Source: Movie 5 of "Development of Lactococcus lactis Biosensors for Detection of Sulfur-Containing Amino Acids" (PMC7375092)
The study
The authors build Lactococcus lactis strains that report methionine or cysteine. The methionine biosensor, WTmet, cannot make methionine and lacks the Opp and DtpT peptide transporters, so its growth is meant to depend on free methionine in its surroundings.

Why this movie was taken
It belongs to a set in which WTmet is co-cultured with different proteinase-positive dairy strains; here the partner is SK11. Both are on a thin agarose pad of defined medium with casein, glucose and 19 amino acids but no methionine, at 30°C. WTmet expresses GFP constitutively (green; it marks strain identity, not methionine directly). SK11 is unlabelled and appears only in bright-field (grey or dark). Single panel, overlay of fluorescence and bright-field, wide-field time-lapse at 60x or 100x. The frame interval, total duration and scale are not given for this file.

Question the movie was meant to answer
How do the GFP-marked biosensor cells and the unlabelled SK11 cells each behave over time when they share medium without added methionine?

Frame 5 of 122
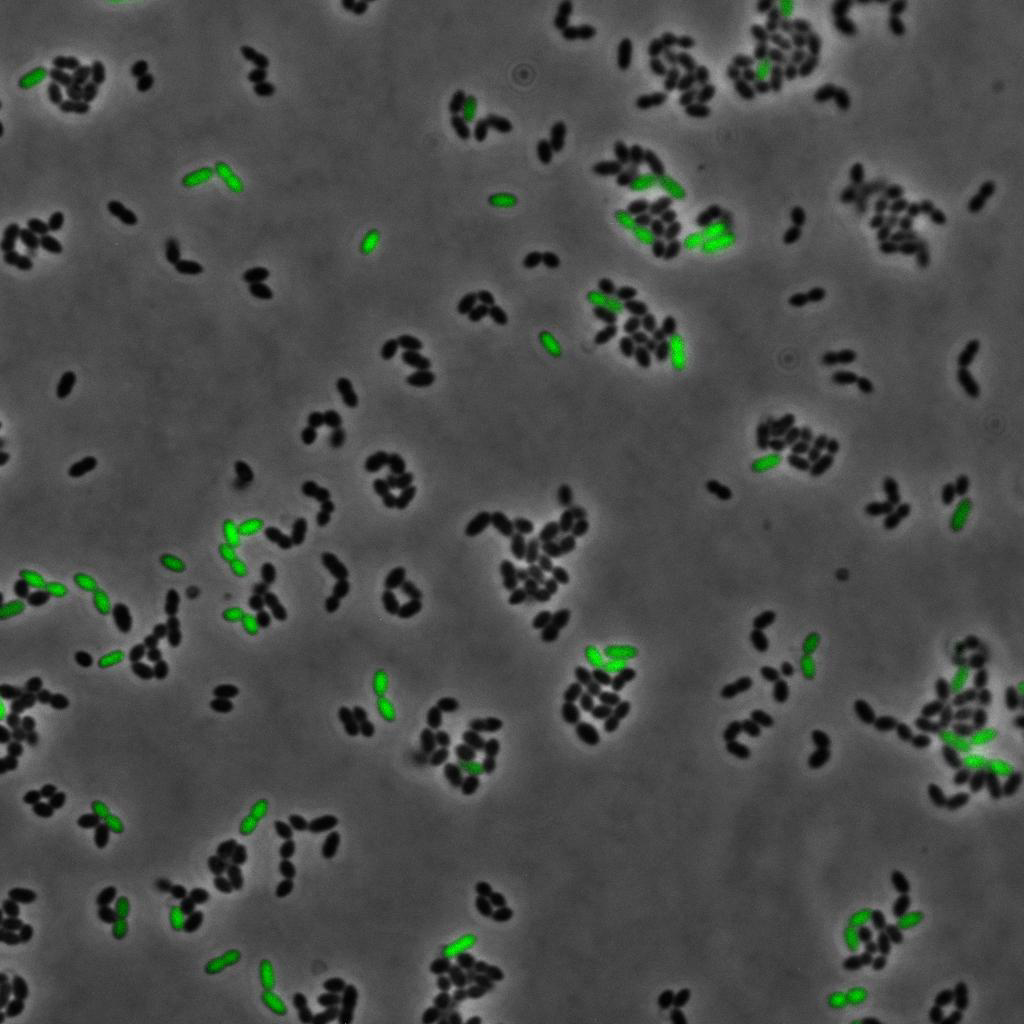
Two *Lactococcus lactis* strains share a surface where methionine is supplied only within casein. Dairy lactococci of the proteinase-positive type carry a cell-wall-anchored protease, PrtP, that cuts casein into peptides. They import these through Opp and DtpT, and their internal peptidases free the amino acids, some of which can leak out. SK11 should be able to feed itself this way. WTmet cannot make methionine or import those peptides, so it should grow only on free methionine, whether leaked by SK11, released outside cells, or left from its own reserves. The experiment asks whether SK11 supplies enough, and whether WTmet's distance from SK11 matters. GFP identifies WTmet; its brightness does not report methionine.

At this early stage, unlabelled SK11 cells greatly outnumber WTmet. They sit as ovoid pairs, bent chains and clusters of up to a few dozen, as expected when daughters stay attached after division. WTmet cells are mostly longer singles or pairs, several pinched at midcell, so they have at least begun dividing, possibly before plating. Some touch SK11 clusters and others lie well apart, giving a natural comparison of proximity. GFP varies between WTmet cells, probably through differences in expression or focus. One frame cannot show whether the clusters grew here or were deposited as aggregates.

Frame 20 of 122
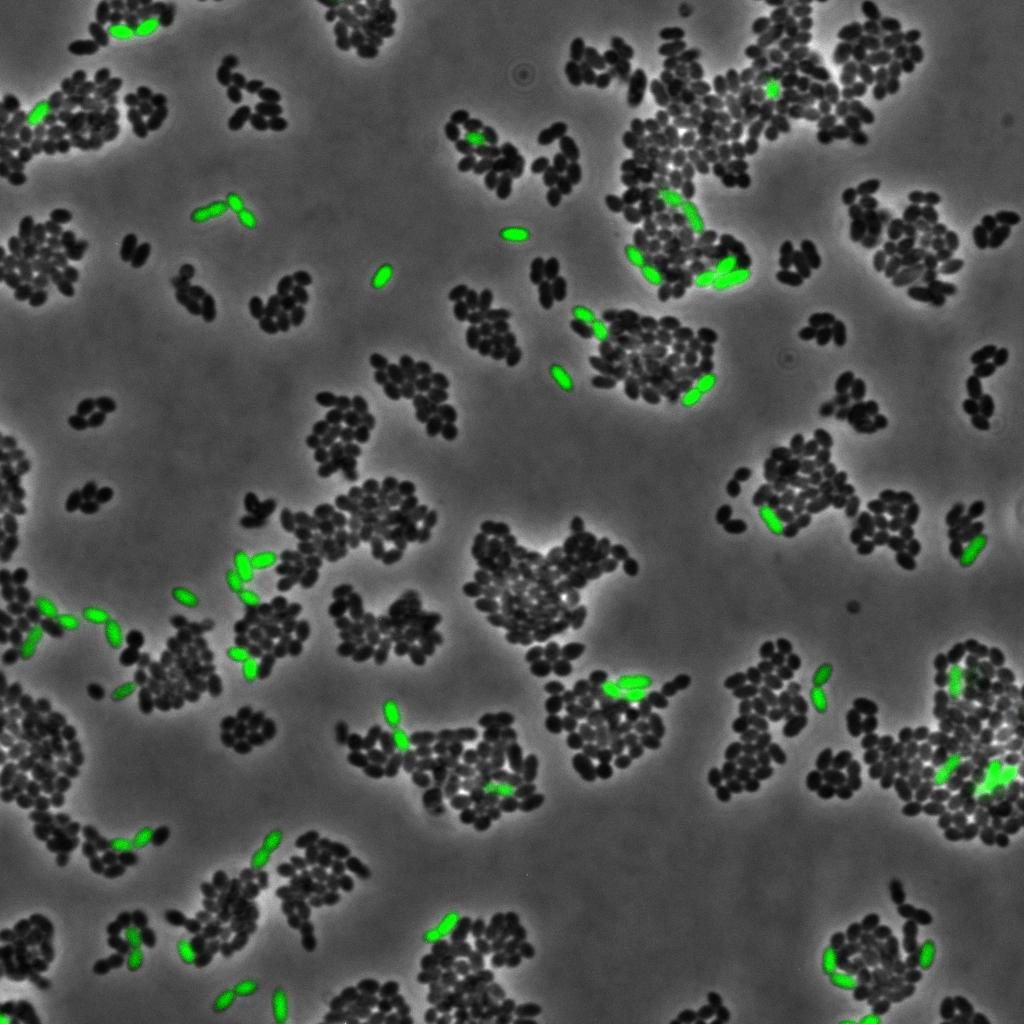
SK11 is multiplying quickly while WTmet grows only slowly. Pairs of SK11 have become groups of about four or more, small rings and chains have filled into packed patches, and the area SK11 covers has about doubled. Daughters stay beside their sisters, so division alone can build clusters like those seen earlier, and neighbouring patches now meet. Growth is uneven: some small groups double in under ten frames, while others hardly divide. SK11 is probably living on peptides cut from casein by PrtP, although carried-over reserves could also support early divisions.

WTmet numbers barely change, but its cells are not fully stalled. A lone rod on open agarose lengthens by roughly a fifth without dividing, and in a nearby pair of WTmet cells the unpinched rod gains a midcell constriction. This slow growth probably uses stored methionine or traces of free methionine. WTmet cells touching SK11 gain no clear advantage yet and are mainly pushed or turned by the expanding patches. Perhaps SK11 keeps most of its methionine as peptides or uses it itself; a longer WTmet lag is also possible.

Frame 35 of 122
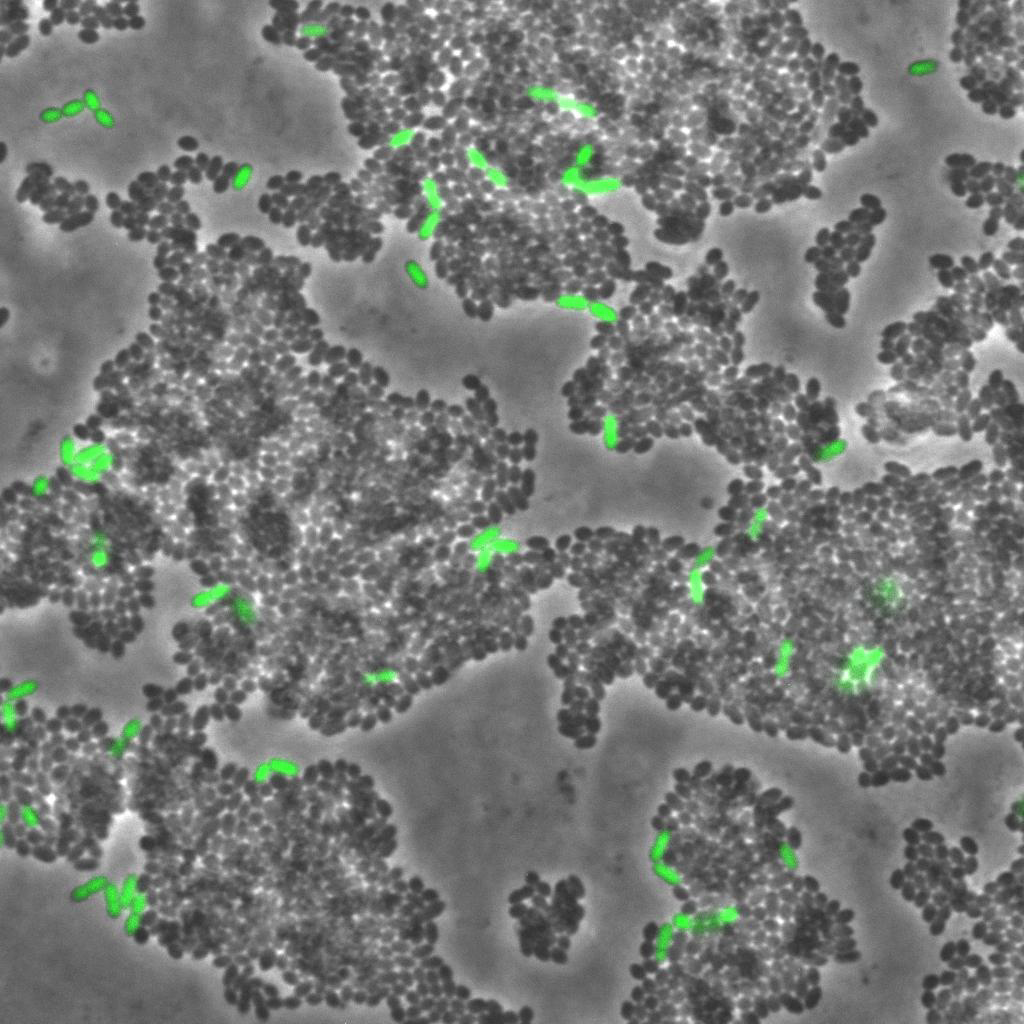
SK11 keeps growing while WTmet's slow growth runs out, so the two strains diverge sharply. One isolated SK11 group goes from about seven cells to roughly 25, although the area covered by SK11 only about doubles as its cells become shorter, pack tightly and, where dark spots appear inside the sheets, probably stack. Neighbouring patches fuse into broad sheets. Such continued growth fits casein use through PrtP, since small carried-over reserves would by now be shared among many descendants.

Two WTmet cells on open agarose have become a chain of four by finishing constrictions already begun, and a lone rod stops lengthening about midway through the interval, while SK11 around it is still expanding. WTmet's stop therefore comes first and probably has its own cause, most simply too little free methionine. Nor does contact help: pairs embedded in SK11 have not founded microcolonies. Expanding SK11 instead turns WTmet cells, crowds them into tight bundles and probably displaces some out of focus.

In the last few frames the whole pad starts to brighten and cell contrast falls. Acid from SK11 may be starting to cloud the casein, though a change in lighting could look similar.

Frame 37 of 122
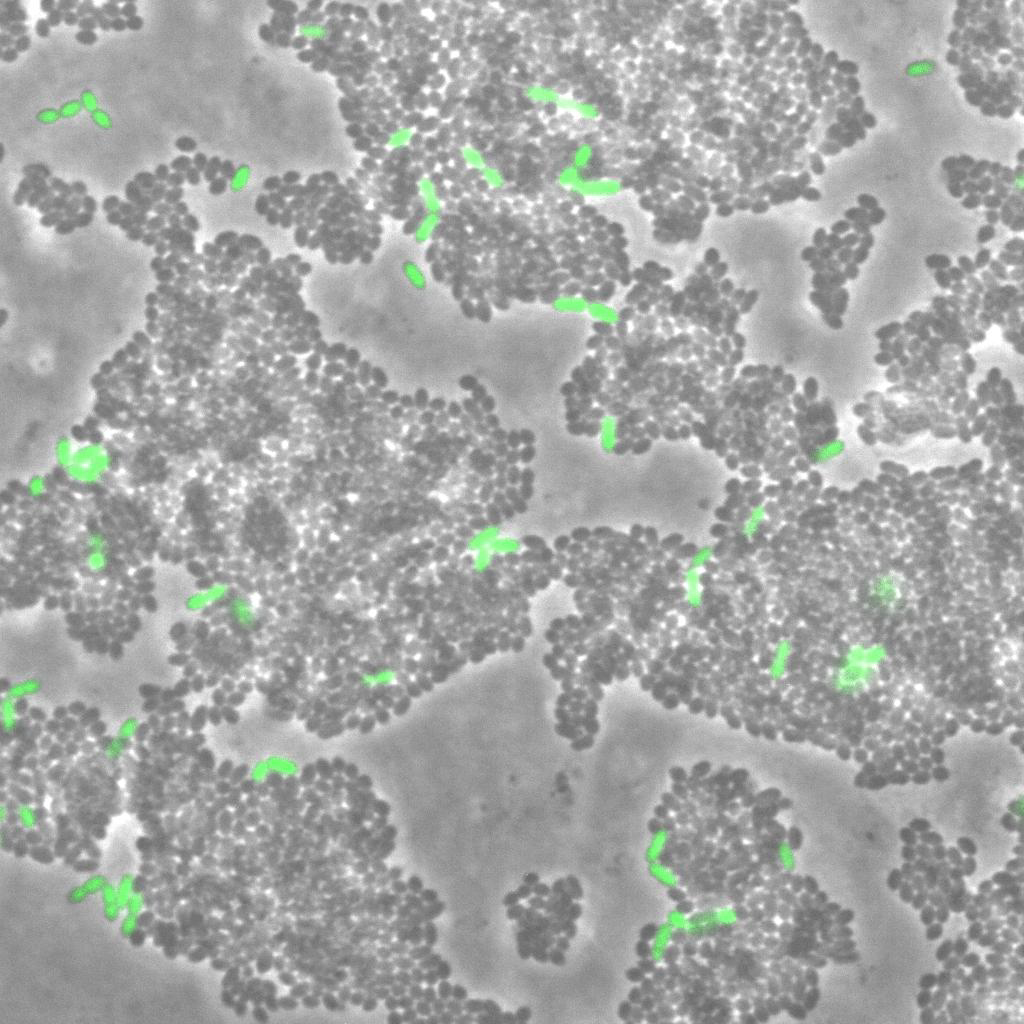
SK11 is slowing as the pad itself changes, and WTmet stays arrested. The isolated SK11 cluster still gains about 7% in area, less than the roughly 11% its earlier pace would give (one doubling in about 13 frames, if evenly spaced). So SK11 is easing down but has not stopped. Small clusters with open agarose around them slow too, which argues against crowding alone and for something shared through the pad, such as lactic acid build-up or a nutrient running out.

The whole pad, empty agarose included, brightens strongly and the contrast of cells falls. The paler cells are therefore not lysing. This is probably casein clumping as SK11 acidifies the pad, because clumped protein scatters light; in milk, casein micelles aggregate as acid brings them near their isoelectric point (PMC10048486). In the same study's movies, casein-free pads do not brighten, nor does a casein pad with sparse growth, whereas casein pads with dense growth do. A lighting change is not excluded.

WTmet's four-cell chain and lone rods show no new divisions. Their GFP is dimming, which fits acid quenching but may also reflect the haze.

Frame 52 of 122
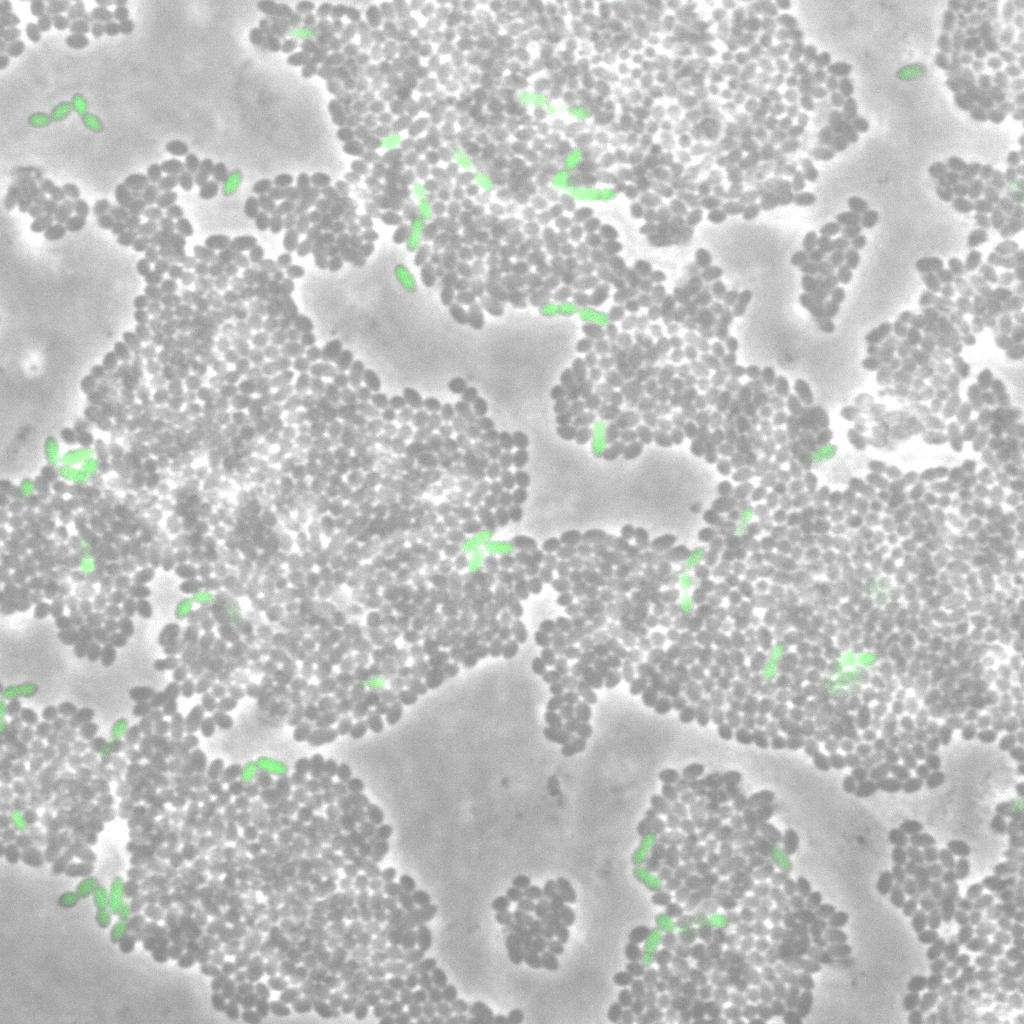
SK11 comes to a stop. Its isolated cluster gains only about a tenth in area, nearly all of it in the first few frames, where its former pace would have about doubled it if frames are evenly spaced. The sheets then keep almost the same margins and gaps. Because clusters bordered by open agarose stop along with crowded sheets, a shared limit through the pad remains likeliest. The pad goes on brightening until it levels off at about the time growth ends, so I favour lactic acid that clumps casein and halts SK11. In other cultures, *L. lactis* stops through falling pH when glucose is ample and through glucose exhaustion when it is scarce (PMC9088255), so glucose remains an alternative.

WTmet stays arrested. Its four-cell chain and lone rods remain as they were; one cell in a pair at an SK11 edge looks more clearly pinched, perhaps a last septum closing without growth. A pause in SK11's own demand for methionine has therefore not visibly rescued its neighbours, though acid could now restrain WTmet too.

GFP falls by nearly half even in the isolated WTmet chain, fastest while the pad brightens, so displacement by SK11 cannot be the whole explanation. A falling internal pH could quench it, with bleaching and the haze contributing.

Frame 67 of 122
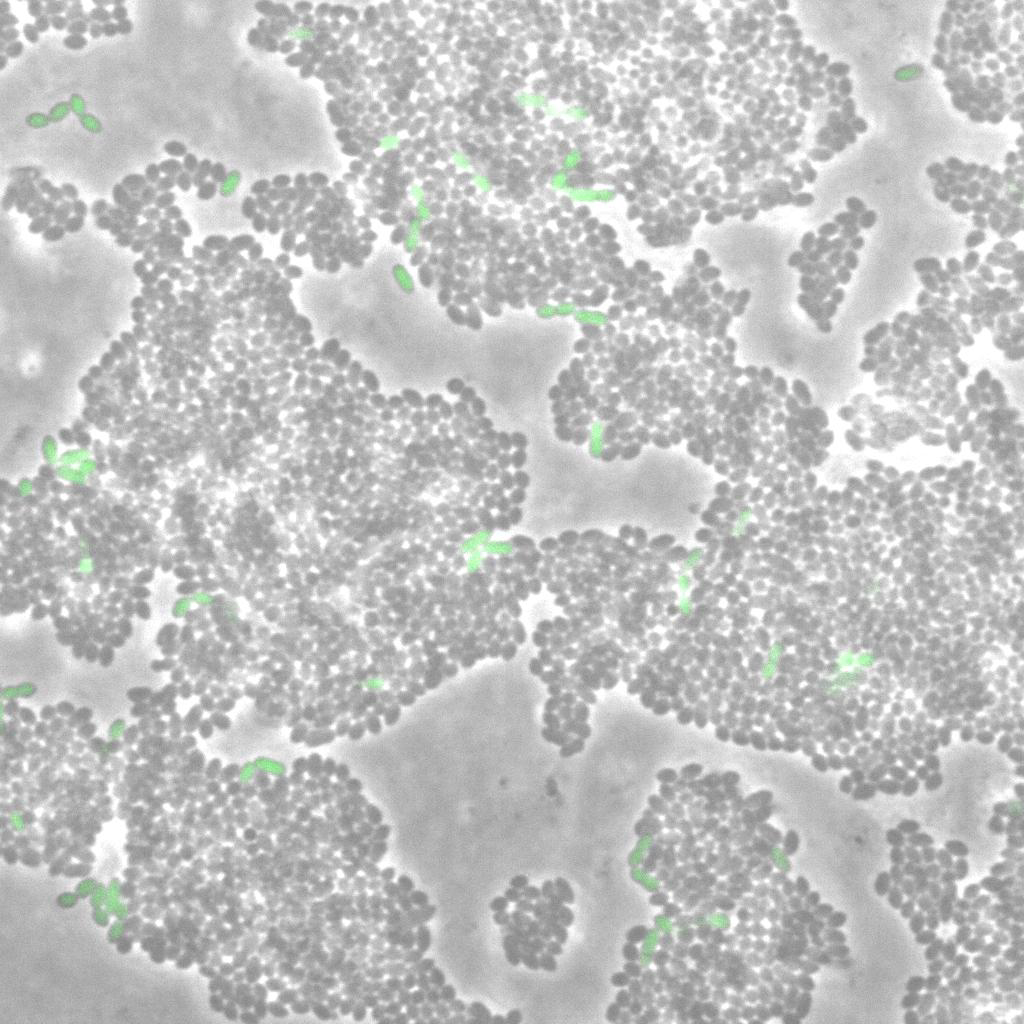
Both strains remain in growth arrest. The isolated SK11 cluster keeps its cells and the sheets keep their margins, so SK11's stop is lasting rather than a brief pause. Most cells keep their outlines, so arrest has not led to widespread lysis. The open agarose beside the sheets still offers room to spread, and the pad stays bright and hazy, which again favours a shared chemical limit, probably acid, with nutrient exhaustion as the alternative.

WTmet's four-cell chain and lone rods do not elongate or divide, which makes a simple long lag less likely, though whatever stopped SK11 could now hold WTmet back too. One WTmet cell at an SK11 sheet edge, beside a bright gap, disappears late in the interval, from one frame to the next. Its GFP goes completely and most of its outline goes with it, so bleaching cannot explain the loss; it probably lysed or detached, and these frames cannot separate the two. GFP in the remaining WTmet cells fades gradually, by about a quarter.

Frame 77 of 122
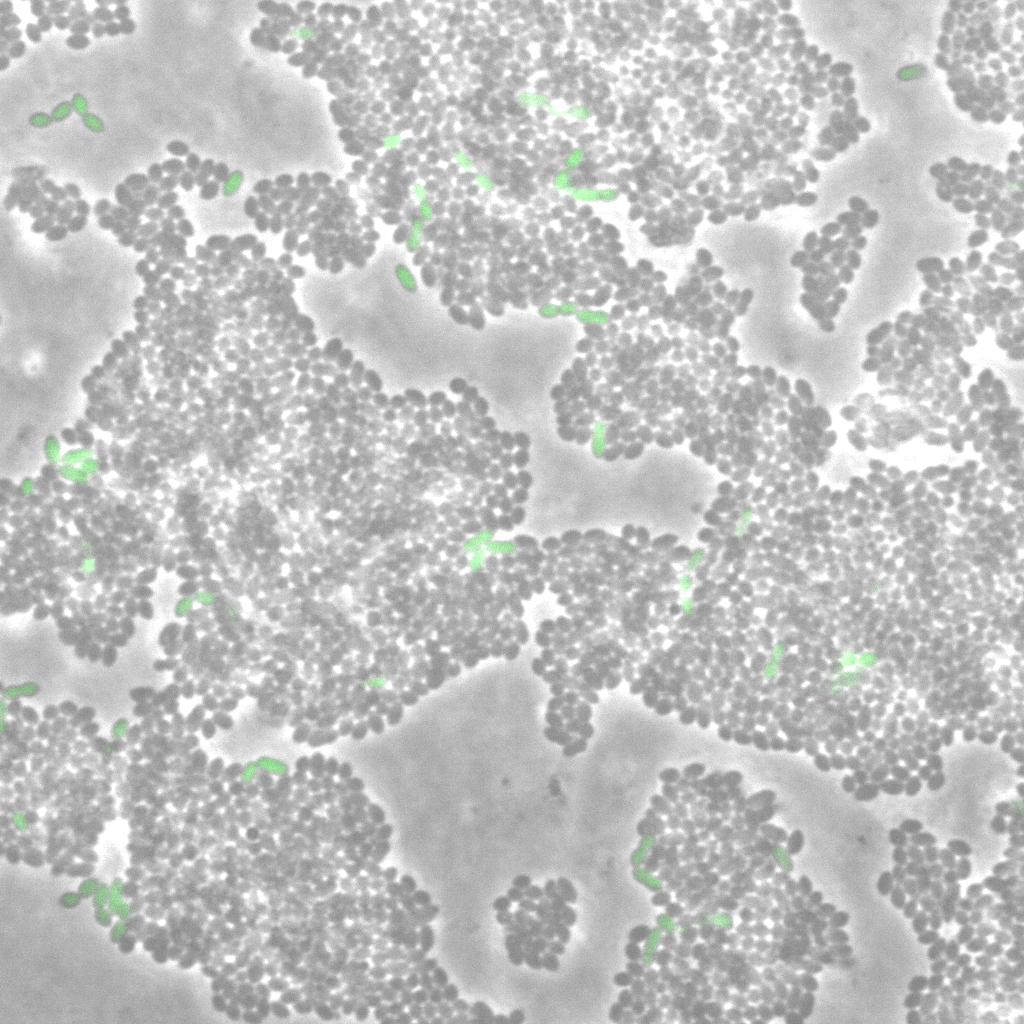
Both strains stay arrested, with no new division, elongation or clear loss of cells. The isolated SK11 cluster and the wedge-shaped one keep the same cells in the same packing, although both border open agarose. SK11 is probably in a stationary-like state. The lasting haze in the pad leans toward acid build-up, since casein would stay clumped while the pad stays acid, but exhausted glucose could hold the cells just as still.

WTmet's four-cell chain and lone rods keep their shape and most of their GFP. Since GFP is a soluble cytoplasmic protein, its retention suggests that their envelopes are largely intact: they look halted rather than burst, though this does not prove they are alive. In other lactococcal cultures, lysing cells release peptidases and amino acids that could feed an auxotroph. SK11 shows no spreading lysis here, and WTmet shows no response to such a release. Even if some methionine did leak out, the condition that stopped SK11 might prevent WTmet from using it.

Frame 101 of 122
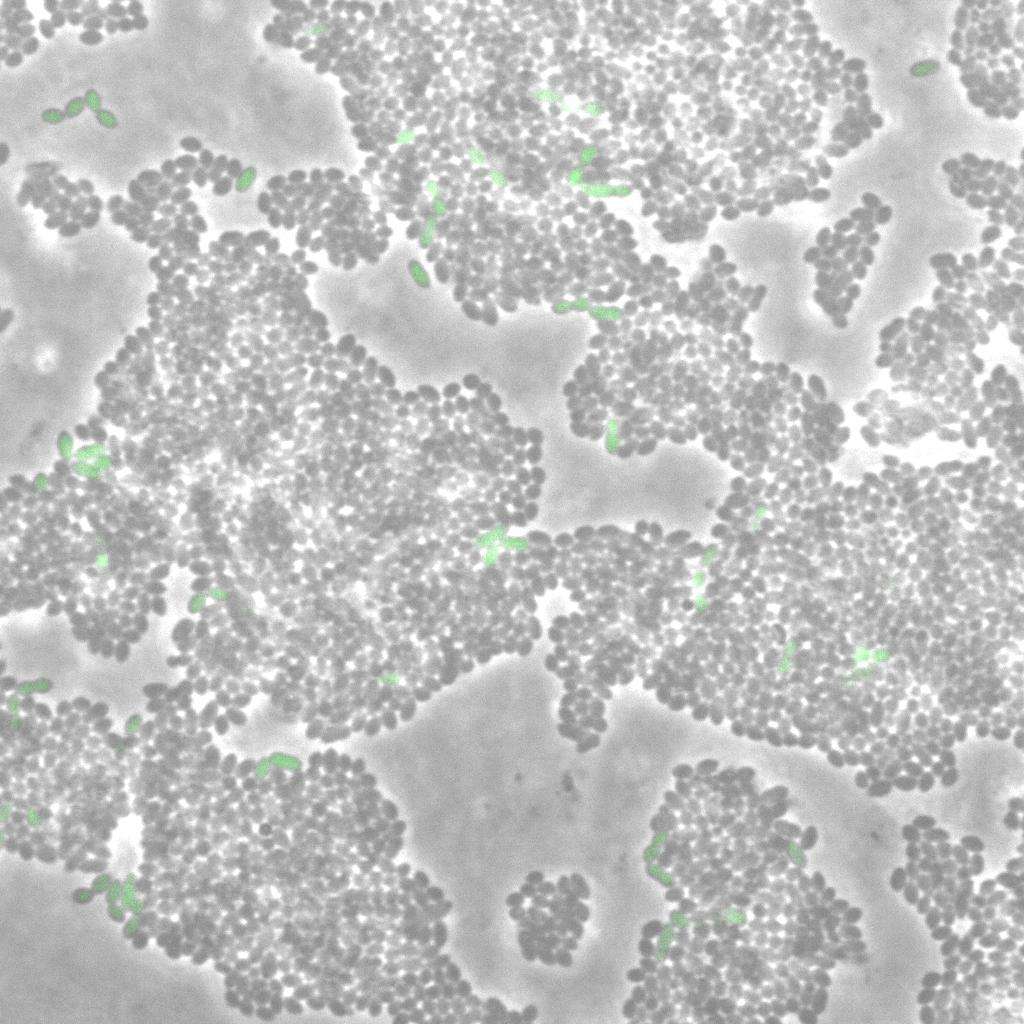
Both strains remain arrested, and SK11's stop now looks like a stable stationary state. Over this interval, its early pace would have given nearly two more doublings if frames are evenly spaced, yet the isolated cluster and the wedge-shaped one keep the same cells and packing. No spreading lysis appears.

WTmet's four-cell chain and lone rods neither elongate nor divide, and WTmet cells pressed against SK11 fare no better than distant ones. Their GFP is slightly dimmer at the end of the interval but still lies within the cells, and none has lost it abruptly; GFP cannot be followed in most frames between because the overlay is saturated. Slow bleaching or acid quenching could explain the fading, with little new protein made to offset it.

Besides acid or glucose exhaustion, an amino acid could be the shared limit: lactococci typically require several (PMC7783315), so SK11 may have spent what it could obtain from casein. The still-hazy pad favours acid, but these images cannot settle the cause.

